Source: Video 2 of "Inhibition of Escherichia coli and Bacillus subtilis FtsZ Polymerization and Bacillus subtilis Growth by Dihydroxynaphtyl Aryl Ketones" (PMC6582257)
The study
The authors test small synthetic molecules, dihydroxynaphthyl aryl ketones (dNAKs), for effects on the bacterial cell division protein FtsZ in vitro, and test one of them, dNAK 4, on growing bacteria.

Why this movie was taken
To watch live Escherichia coli in a CellASIC ONIX2 microfluidic chamber at 37°C before, during and after exposure to dNAK 4. The movie opens with a title card. Perfusion scheme: 0 to 4 h, LB medium alone; 4 to 12 h, LB with 32 µM dNAK 4; 12 to 20 h, LB alone. The exact strain in the movie is not stated (E. coli K12 is used in the paper's growth curves). Images are greyscale, with no fluorescent marker mentioned, in a single panel, taken with a Lionheart FX automated microscope, one picture every 10 min for about 20 h. A clock (h:min:s) is printed at top right; the scale bar at bottom right appears to read 30 µm.

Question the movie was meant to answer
How do the growth and division of the E. coli cells in the chamber compare across the three perfusion periods?

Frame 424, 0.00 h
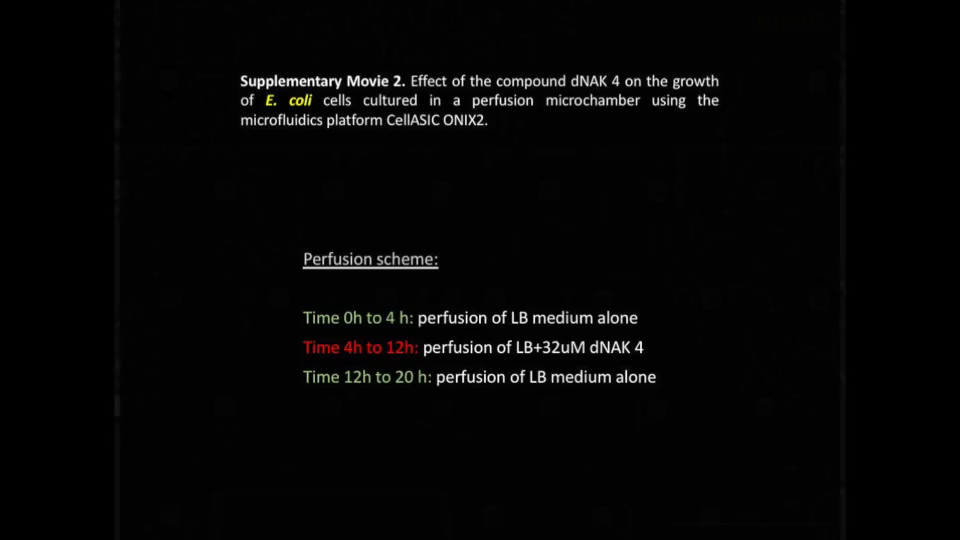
The system is a population of Escherichia coli, rod-shaped bacteria that grow by inserting new wall along their sides and then divide at mid-cell. Division is known to depend on FtsZ, a tubulin-like GTPase whose filaments assemble beneath the inner membrane into the Z-ring. The ring recruits and guides the septal wall-building enzymes, while the Min system and nucleoid occlusion keep it away from the poles and off unsegregated DNA. In LB at 37°C a well-fed cell can double in roughly 20 to 30 minutes, and the movie's clock advances in 5 min steps although one picture per 10 min is stated, so each generation spans only a few pictures.

The experiment perfuses LB for 4 h, LB with 32 µM dNAK 4 for 8 h, then LB again for 8 h, so each colony is its own control and recovery can be tested. If dNAK 4 blocked only FtsZ, cells should keep elongating into filaments without septa. If elongation also stopped, a broader target such as membrane or metabolism would be likelier; if nothing changed, the outer membrane or efflux pumps may be keeping the compound out.

This frame is the title card with the perfusion scheme and shows no cells, so their starting number, length and health are still unknown.

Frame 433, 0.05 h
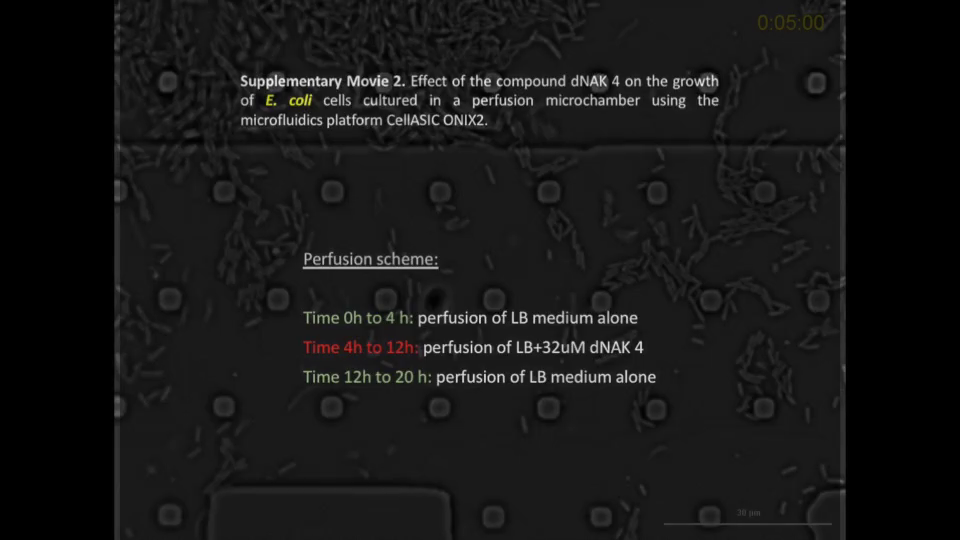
The E. coli enter the LB period as an already sizeable population of short, separate rods, so division was working before any dNAK 4 arrived. Against the scale bar the separable rods are roughly 2 to 4 µm long, an ordinary E. coli size, and I see no clear long, septum-free filaments. The cells appear because the title card is fading out, not because they multiplied: the clock reads only 5 min, less than one generation.

The bacteria are unevenly spread, densely packed beyond the step in the chamber, in loose clusters and strings around the pillars, and sparse elsewhere. Some strings of end-to-end rods may be recent sisters still touching, though loading flow could also line cells up. The step probably marks a change in ceiling height, which would affect how well cells are held.

At the expected LB growth rate, 4 h allows about 8 to 12 doublings, so crowding or washout could limit cell numbers before the drug does. Cell length and septation may therefore be better readouts than coverage.

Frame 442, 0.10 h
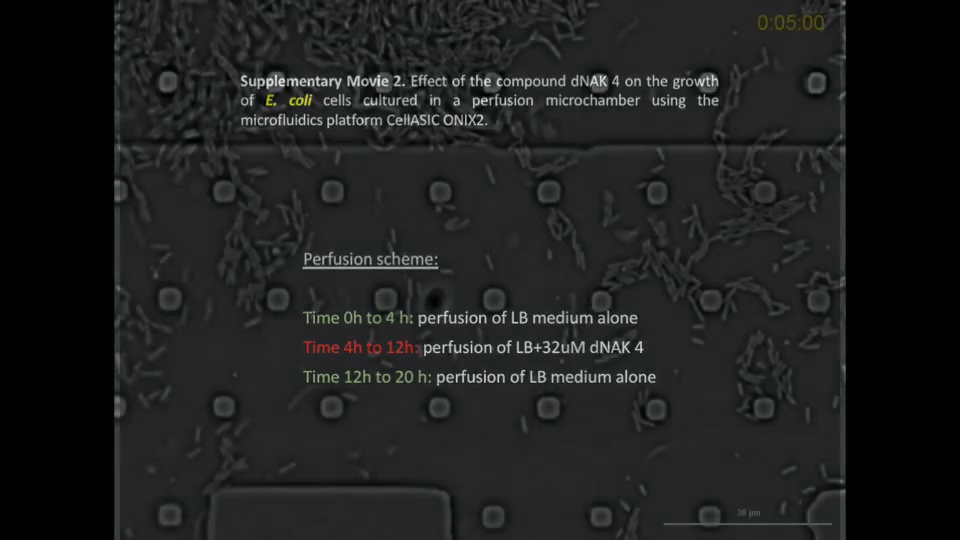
The E. coli have not visibly grown, divided or moved: the clock still reads 5 min, and the same rods lie in the same clusters, so this is the same moment seen more clearly as the title fades. It says nothing about growth rate yet.

The clearer view supports the earlier reading of a population made mostly of short, separate rods, with no obvious filaments before dNAK 4. Several isolated cells among the pillars look fainter and blurred while their clustered neighbours are sharper, so they probably sit at a different depth and are less firmly held under the ceiling. Such cells could later drift or wash away, so a lost cell need not be a dead one. The rods in the tighter clusters should be the safer ones to follow for elongation and septation.

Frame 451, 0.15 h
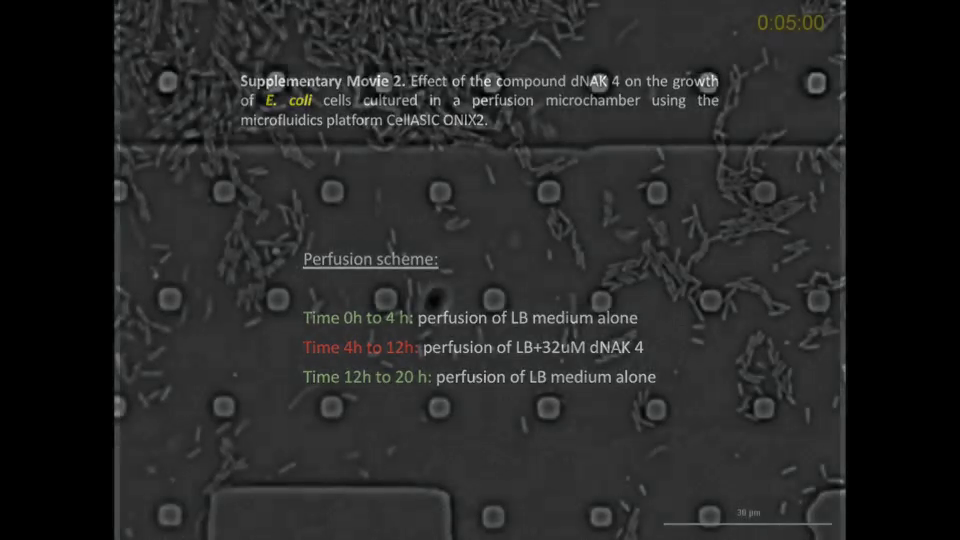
The E. coli did not change: the printed clock still reads 5 min, and every rod I can follow in the clusters next to the pillars keeps its length, angle and neighbours. This is the same instant held while the title fades, so the unchanged cells are not evidence of a lag or of arrested growth. In LB at 37°C, even a real 10 min step should lengthen a fast-growing rod by roughly a quarter to two fifths.

The loose cluster below the step remains a useful drug-free reference, because its rods are mostly separate and short. One compact, round, bright body sits among them; it could be a rod standing on end, a rounded or damaged cell, or debris, and a single time point cannot tell these apart. Because it is there before dNAK 4 arrives, similar bodies seen later should not automatically be blamed on the compound.

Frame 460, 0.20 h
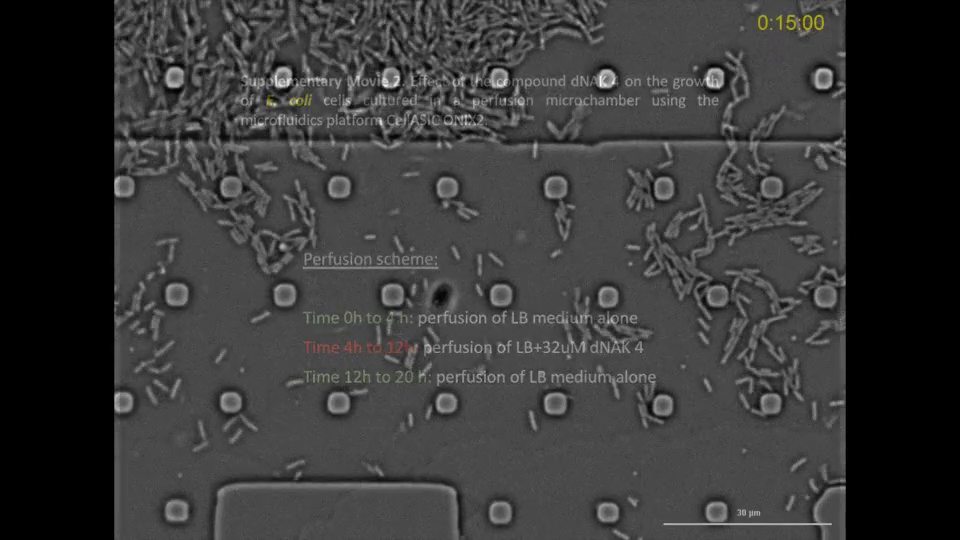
The E. coli are being redistributed in the chamber faster than they could grow. Rods below the step leave or join clusters within minutes: a lobe of the loose cluster disappears, a fan of rods gathers at one pillar, and a clump above the large block assembles and then scatters. Flow or settling of weakly held cells is the likeliest cause, though flagellar swimming could contribute. Most of the cluster's reshaping comes in the first 5 min, after which its core largely holds, so the cells may be settling under the ceiling.

The rods remain short and separate. Some growth is expected in 10 min, but new neighbours cannot be counted as daughters while cells move this much. Denser packing beyond the step could combine arrivals, growth and sharper focus.

The round bright body stays put without elongating, which favours debris or a stuck, inactive cell. I earlier called clustered rods safe to follow; only some are.

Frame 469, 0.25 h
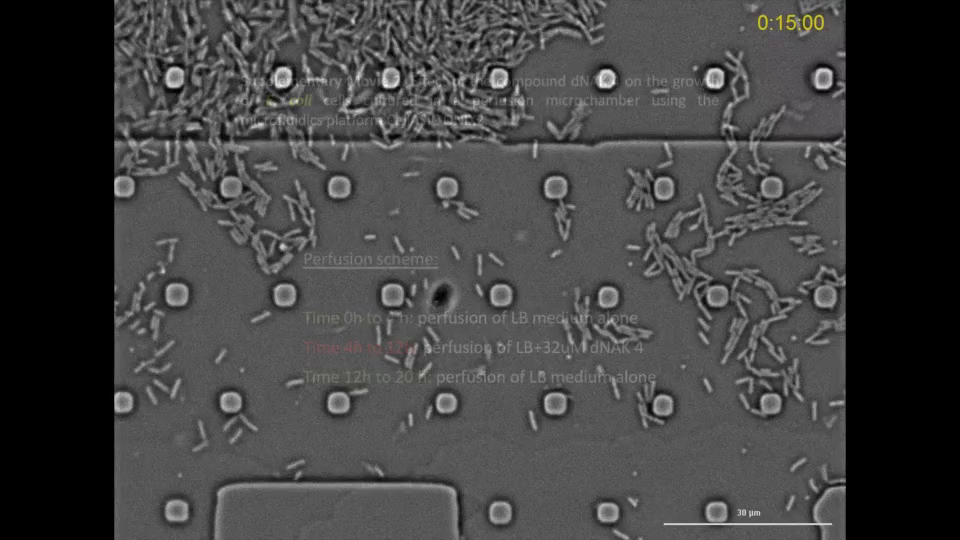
The E. coli show no growth, division or movement here, because the clock still reads 15 min and this is the same moment seen more clearly as the title fades. The rods around the pillars below the step keep their lengths, angles and neighbours, and so does the round bright body. This stillness therefore does not show that the cells have settled under the ceiling; that needs a later clock time.

The clearer view does sharpen the drug-free baseline. Individual rods are short, and the longer lines near the pillars are mostly broken into rod-length units, as expected if septation is finishing normally, although cells gathered by flow could look similar. Where rods overlap beyond the step, their ends are hard to separate, so apparent long cells there would be weak evidence of filamentation. The sparser clusters should give a fairer comparison once dNAK 4 arrives.

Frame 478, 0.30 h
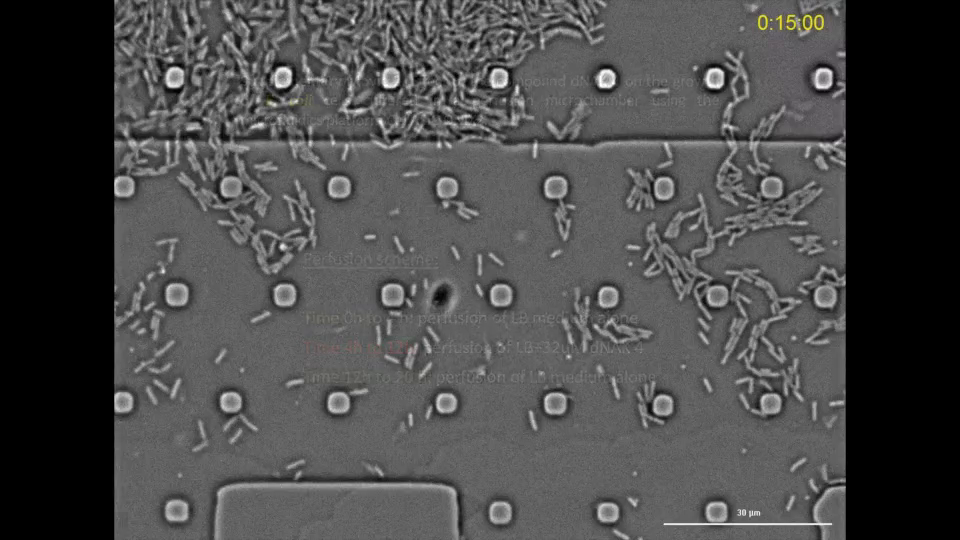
The E. coli show no growth, division or movement here: the clock still reads 15 min, and the rods around the pillars and just below the step keep their lengths, angles and neighbours. This is the same picture held while the title fades, so it cannot tell us whether the cells are elongating, stalled or settling under the ceiling.

The earlier rearrangement keeps its meaning: most of the loose cluster's reshaping fell between the 5 and 10 min pictures and less between 10 and 15 min, which fits cells settling, although two steps are weak evidence.

The drug-free baseline stands: mostly short, separate rods, with no clear filaments in the sparse clusters. The next clock time will show whether these clusters hold together long enough to reveal elongation and septation.

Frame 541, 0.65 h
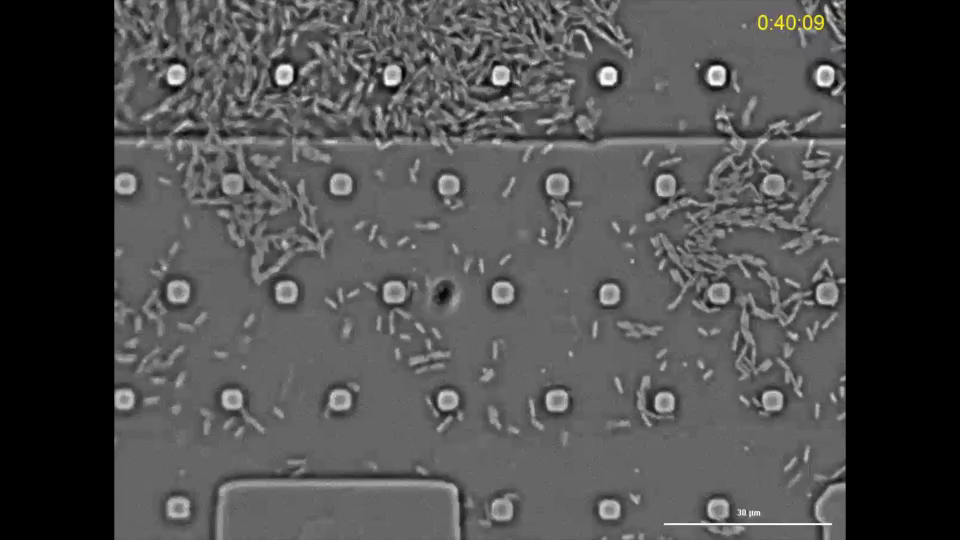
The E. coli are probably growing and dividing in drug-free LB, while weakly held cells are still being reshuffled. The cluster below the step keeps its overall outline for 25 min, about one expected generation, yet its gaps fill with rods. The chain along its lower edge lengthens, swings outward and folds back by 35 min, as if pushed by growing neighbours or bent by flow. The dense population beyond the step also fills in and spreads sideways, though arrivals could add to this and softer focus now blurs cell ends there.

More short rods lie scattered among the pillars, some in side-by-side or end-to-end pairs. Isolated rods become about half as numerous again between 20 and 40 min while their typical length stays near 2.6 µm, so cells divide about as fast as they elongate, although I cannot trace most to a mother cell and shedding from the clusters could add some. No clear filaments appear.

The cluster's persistence over this interval suggests that its core is held more firmly than the free cells.

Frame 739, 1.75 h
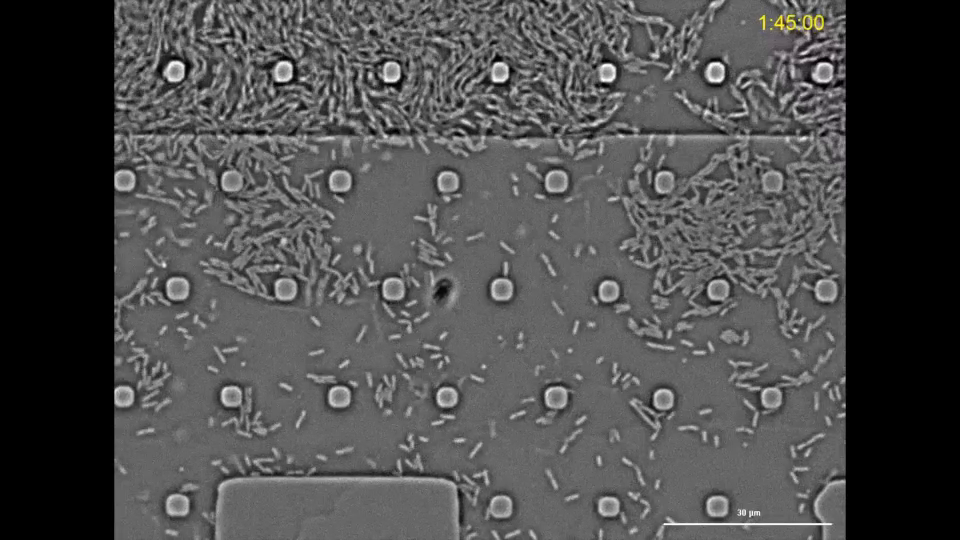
The E. coli population is still expanding in drug-free LB, and growth with completed division is the likeliest main cause. Both clusters below the step fill with short rods and become compact patches. Beyond the step, the packed cells form locally parallel streams and bacteria occupy once-empty space, as expected when elongating rods push on one another under confinement, although flow could also align and carry them.

Isolated rods are more numerous and, by the end, shorter: their median length holds near 2.6 µm until about 1 h 30 min and is then about 2.2 µm. I see no clear filaments, so septation is keeping pace with elongation or slightly outrunning it, perhaps because crowding is starting to slow growth. The net increase looks smaller than the roughly 4- to 9-fold expected from 20 to 30 min doublings over 65 min. Washout, overlapping cells or slower growth could explain that shortfall.

One cluster loosens around 1 h to 1 h 10 min before refilling, so even clustered cells are not firmly held and local crowding cannot give a clean growth rate.

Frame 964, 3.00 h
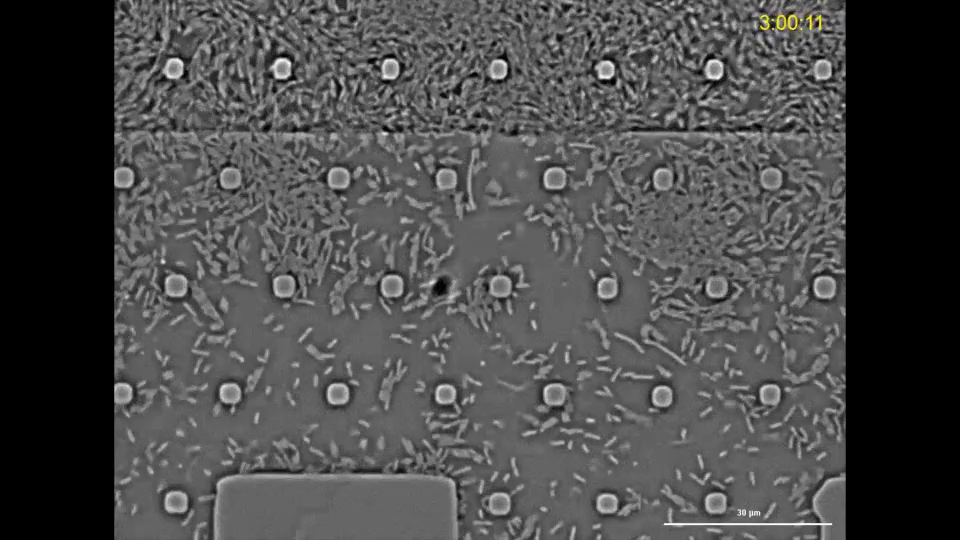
The E. coli keep multiplying in drug-free LB, and a few cells stop dividing while still growing. Beyond the step, cells close the last large gap by about 2 h 45 min, and below it both clusters thicken until single rods in the denser core are hard to resolve. Free rods also multiply among the pillars, though shedding from the clusters could supply some.

Most free rods remain about 1.7 to 3.2 µm long, with little further change in typical length, so septation balances elongation in the population. The parallel streams beyond the step break into shorter, less ordered patches, as expected of stubby rods, but overlapping layers could look similar.

One rod near the third pillar row can be followed throughout: it lengthens from about 5 to nearly 8 µm as a smooth, septum-free rod while its neighbours stay short, so it is a true, slowly growing filament. A second thin line, about 10 µm long, is beside an upper pillar by about 2 h 25 min; it reaches that spot already long, so it was carried in. Rare division failure therefore occurs in plain LB, before any dNAK 4.

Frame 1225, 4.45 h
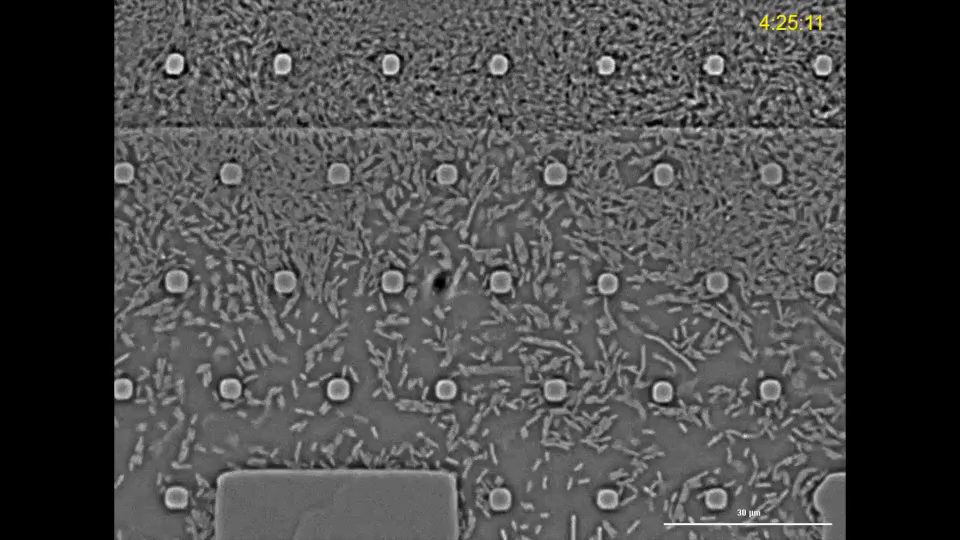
The E. coli go on multiplying through the switch to dNAK 4, with no clear response in its first 25 min. The two clusters below the step spread toward each other and largely close the gap between them from about 3 h 40 min onward, and free rods become denser among the pillars. Growth with completed division is the likeliest source, although shedding and flow clearly move cells too.

Most separable rods remain about 1.6 to 3.2 µm long. A fast, complete FtsZ block should roughly double cell length within one generation, but slow delivery, slow entry across the outer membrane or efflux could delay any effect, and slower-growing cells would lengthen less, so this is not yet evidence of resistance.

The two long cells that predate dNAK 4 keep elongating slowly without dividing. The line by the upper pillar swings and goes from about 10 to 13 µm, and the smooth rod near the third pillar row goes from nearly 8 to about 11 µm. Both grow far below the LB maximum, and their growth began in LB, so neither can be attributed to the compound.

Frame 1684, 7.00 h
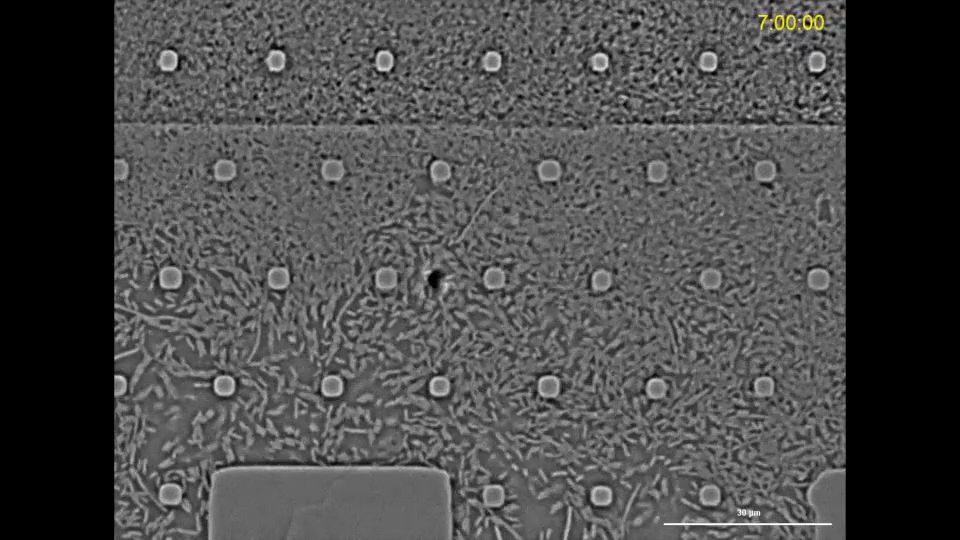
The E. coli keep multiplying and completing septation 3 h into dNAK 4 exposure, so FtsZ is evidently still building working Z-rings in most cells. The crowded layer advances from the step past the third row of pillars, first on the right. The gap above the large block stays sparse until about 5 h 20 min, then fills progressively, probably by division plus cells pushed or carried from the crowd.

The open ground between step and block shrinks from about a fifth of the area to well under a tenth, at least as fast as in the last LB hour, so expansion does not falter. Separable rods shorten instead of lengthening, from a median of about 2.2 to 1.8 µm. A full FtsZ block in still-elongating cells should have made filaments common by now. Poor entry, efflux or weak activity at 32 µM in cells could explain their absence, but are unresolved here.

A minority do grow without dividing: one rod left of the block's midline lengthens from about 6 µm at 5 h 20 min to about 9 µm, and a few other lines near 10 µm stand among short neighbours. Such cells also arose in plain LB, so they cannot be pinned on dNAK 4, although a small rise would be hard to exclude.

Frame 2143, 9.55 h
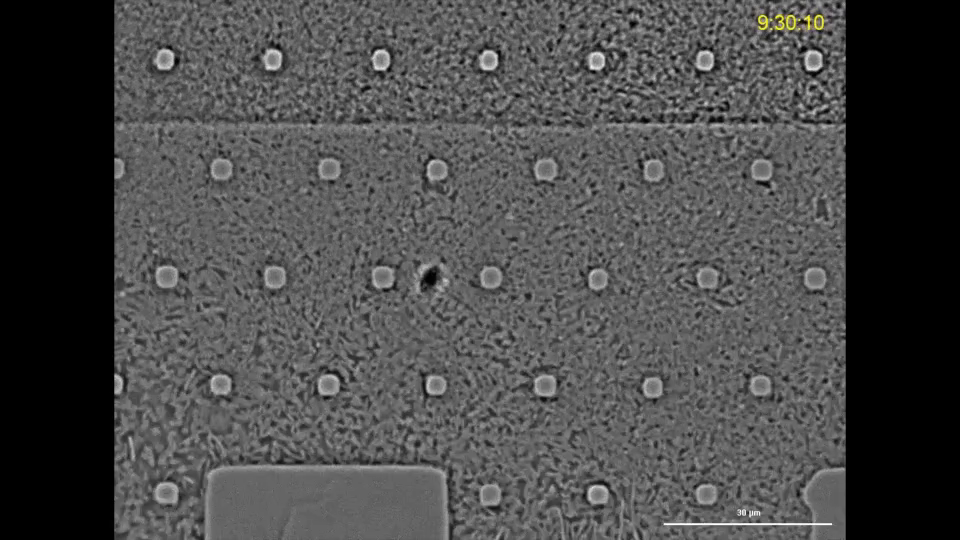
The E. coli go on multiplying through 5.5 h of dNAK 4 and nearly fill the chamber, so the compound has stopped neither growth nor division across the population. The open ground above the large block fills from about 7 h 25 min and is largely closed by 8 h 40 min. Gaps linger longest in the lower left corner. Division probably supplies most of these cells, with crowding or flow carrying some in.

Separable rods are mostly about 1.5 to 2.5 µm long, no longer than at 7 h. In other E. coli cultures cells also shrink as they run toward stationary phase (PMC13018629), so local nutrient shortage is a plausible cause, though tilt and overlap could shorten them too. The undivided rod left of the dark body reaches about 10 µm by 7 h 25 min and then becomes hard to follow in the crowd, as do the few others near the lower edge. Long cells remain a small minority while they can be counted, which argues against progressive filamentation.

Coverage is nearly saturated, so it can no longer reveal partial growth inhibition, and little free space remains for seeing recovery after washout.

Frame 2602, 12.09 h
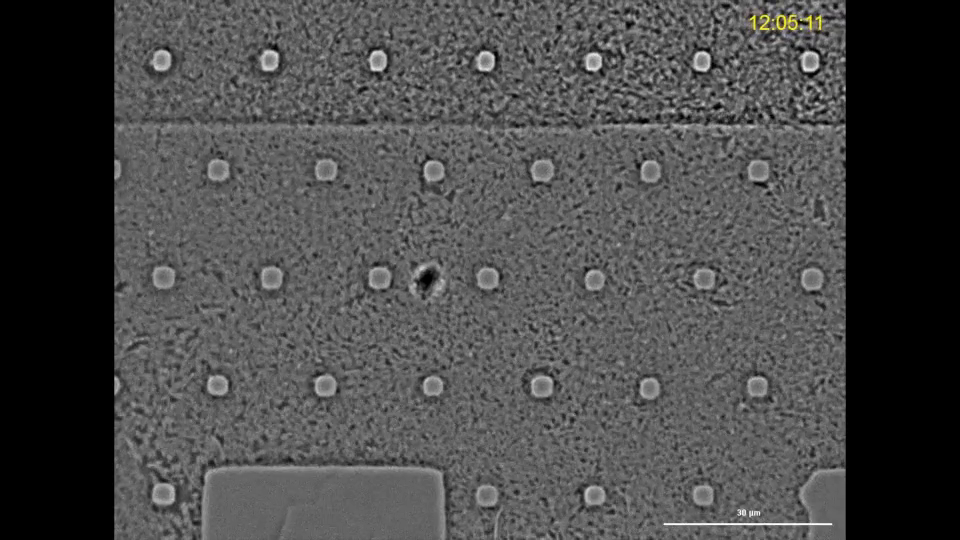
The E. coli all but fill the chamber by the end of dNAK 4 exposure, and expansion slows for lack of room and probably nutrients. Above the large block, distinct rods give way to tightly packed, nearly dot-like cells by about 10 h 50 min, with the change spreading leftward. Neighbours that were still exchanging places at about 9 h 30 min largely hold them after about 10 h 30 min, so the crowd jams while the compound is still present, hours after its arrival rather than at it. Later change is mostly confined to the lower left corner, where gaps remain. Rods there are still separable and about 2 to 4 µm long, whereas those in the crowd look nearer 1 to 2 µm. That contrast fits smaller division size in slow-growing, starved cells, although upright or stacked rods would look equally short.

The few thin lines beside the block become fewer, so 8 h of compound has produced no visible build-up of filaments, and most cells evidently still assemble working Z-rings. Partial inhibition could be hidden by crowding. The clock is only 5 min past the scheduled return to LB, too early to judge recovery, and a packed chamber has little left to show.

